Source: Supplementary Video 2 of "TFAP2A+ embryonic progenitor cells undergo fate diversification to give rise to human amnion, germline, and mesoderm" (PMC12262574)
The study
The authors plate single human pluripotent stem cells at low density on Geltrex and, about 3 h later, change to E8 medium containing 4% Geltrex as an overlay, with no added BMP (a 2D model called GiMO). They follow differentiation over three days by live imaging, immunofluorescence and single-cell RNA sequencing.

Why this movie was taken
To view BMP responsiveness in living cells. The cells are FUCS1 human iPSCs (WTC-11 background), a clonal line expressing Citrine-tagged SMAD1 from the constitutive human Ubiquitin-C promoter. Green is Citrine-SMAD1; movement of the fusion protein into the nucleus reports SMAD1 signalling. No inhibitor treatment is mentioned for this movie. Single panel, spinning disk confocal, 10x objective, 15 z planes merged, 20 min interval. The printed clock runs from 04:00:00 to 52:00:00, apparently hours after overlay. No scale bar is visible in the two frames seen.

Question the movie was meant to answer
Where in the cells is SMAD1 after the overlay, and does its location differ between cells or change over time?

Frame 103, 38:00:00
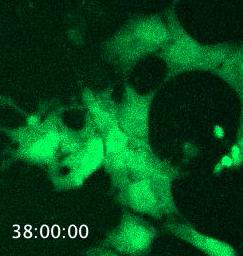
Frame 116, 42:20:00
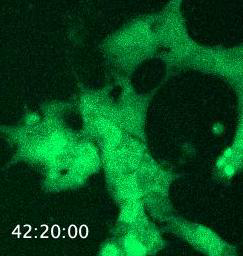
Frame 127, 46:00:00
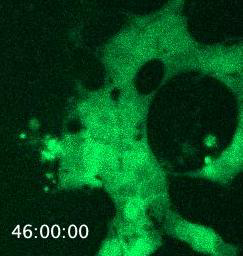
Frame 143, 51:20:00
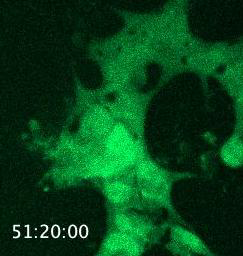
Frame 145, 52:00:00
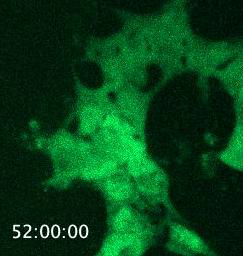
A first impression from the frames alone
Nuclear SMAD1 fades as separated cells fuse into a continuous sheet. Seen: at 41:00-42:20 the inner daughter and the central cells lie on either side of a dark cleft, and several have compact bright regions, probably nuclei. The cleft narrows and is largely gone by about 45:00-46:00. Over the same hours the inner daughter and central cells become much more even, while the lower-right arm stays distinct. Known: in dense human pluripotent colonies, basolateral receptor placement and secreted inhibitors such as NOGGIN restrict BMP response to the edges. Inference: maturing contacts may hide receptors or trap inhibitor, ending the response cell by cell within a few hours. Flattening after contact would also lower apparent nuclear contrast.

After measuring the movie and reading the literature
SMAD1 fading does not follow cell contact
In the one colony filmed, the gap between neighbouring stem cells does close and their glow briefly evens out, but most of the dimming comes before the gap closes and a bright compact region is back inside the joined sheet about two hours later, so the movie does not show that contact switches off BMP signalling.

What cannot be tested comes first: the movie has no nuclear marker, junction marker, single planes or inhibitor, and it shows one colony. Neither true nuclear exit of SMAD1 nor a new junction can be proved.

The first reader saw a dark cleft between the inner daughter of a lower-left division and the central cells. As it vanished, bright, probably nuclear, Citrine-SMAD1 patches faded, and the reader proposed that new contacts end the BMP response.

The cleft is real: deepest at 41:40-42:40, largely gone by 45:00-46:40. The colony does look more even around then, and the share of strongly contrasted spots reaches its low, 0.48, just at closure. That favours the reader, though the same index gives 0.77 in an earlier period that looks even.

The order of events does not favour the proposal. In the one inner daughter, the clearest dimming step is at 41:40, while the cleft is still deepening, and more than half of the total fall is over when the cleft is deepest. The central cells likewise dim mostly before closure. Frame by frame, brightness does not follow closure at any lag tried. An earlier closing of the same cleft was followed by almost no dimming, although clipping could hide some.

Nor does the fade last. By 47:00-50:20 a compact bright ridge inside the joined sheet is back at 218-220, from 195, against 223 at first. That it is the inner daughter is inferred. So neither of two closing episodes was followed by lasting loss.

Cell shape probably explains much of it. The left lobe spread by 16% while its summed signal changed by only 5%. SMAD1 merely leaving the nucleus would also conserve the sum, so this does not decide between them. The bright outer sister also broke up at 45:00-46:00.

The source paper already says that some cells in this movie keep nuclear SMAD1 while others lose it rapidly, and its stained day-2 colonies show a more even body beside cells with nuclear SMAD1. It does not link loss to contact. The other movies opened lack the reporter.

The mechanism itself is known. In hiPSC layers given BMP4, pSMAD1,5-positive cells fall from 88% to 8% between 6 and 18 h as tight junctions form, with junction-perturbing controls; edge restriction by receptor position and NOGGIN is established.

I conclude that the evening is partly real but brief, most likely from spreading, movement, overlap and one death; genuine nuclear loss unrelated to contact remains possible; a contact-timed shut-off is not supported.

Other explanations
(1) Genuine cell-by-cell nuclear loss of SMAD1 not timed by contact (about 30%). FOR: the paper's text says it of this movie; its stained d2 colonies have a more even Citrine body beside nuclear-SMAD1 cells; conserved summed signal. AGAINST: the tracked bright region loses contrast for only about 4 frames (1 of 1).
(2) First reader: maturing contacts hide receptors or trap inhibitor (about 7%). FOR: established in BMP4-treated layers; lowest spot contrast coincides with closure. AGAINST: order, recovery within about 2 h, an earlier closing without dimming, and no junction evidence. 0 of 2 closing episodes was followed by lasting loss.
(3) Bleaching or focus drift as main cause (about 3%). FOR: the upper-right sheet dims 99 to 82. AGAINST: the centre recovers; no repeated or spliced frames.

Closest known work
Nearest, PMC9867713 (opened): BMP4-stimulated hiPSC layers; control pSMAD1,5-positive cells fall from 88.3% at 6 h to 22.3% at 12 h and 7.7% at 18 h as ZO-1 becomes organised; blebbistatin and LPA tests; BMPR1A position. Same: epithelial closure ends BMP response. Differs: added BMP4, dense culture, fixed cells. Nothing is left as an established new result from this movie.
PMC6398983 (opened): live SMAD4, uniform then edge-restricted by about 12 h; SMAD1 restricted to the edge. Added BMP4, micropatterns.
PMC6814242 (opened): BMP signalling first widespread, then edge-restricted through receptor localisation and NOGGIN.
PMC6234031 (abstract only): live SMAD1 reporter, stable SMAD1 signalling. PMC5769627 (abstract only): radial pSMAD1 gradient.
Source PMC12262574 (opened): cells in this movie retain or lose nuclear SMAD1.

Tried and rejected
Contact-timed loss of nuclear SMAD1: 0 of 2 closing episodes followed by lasting loss. Lag correlation: none strong, none in the predicted direction with the cleft leading by 2 or more frames. Spreading test: consistent but cannot exclude export. Repeated or spliced frames: none. Pure bleaching: centre recovers. The arm as a steady control: it varies too much. Unreliable measures: fixed-box inner contrast after f129 and cleft index after f130 (values above 1); spot index, because the even-looking f44-56 scores 0.77. Other movies lack the reporter.

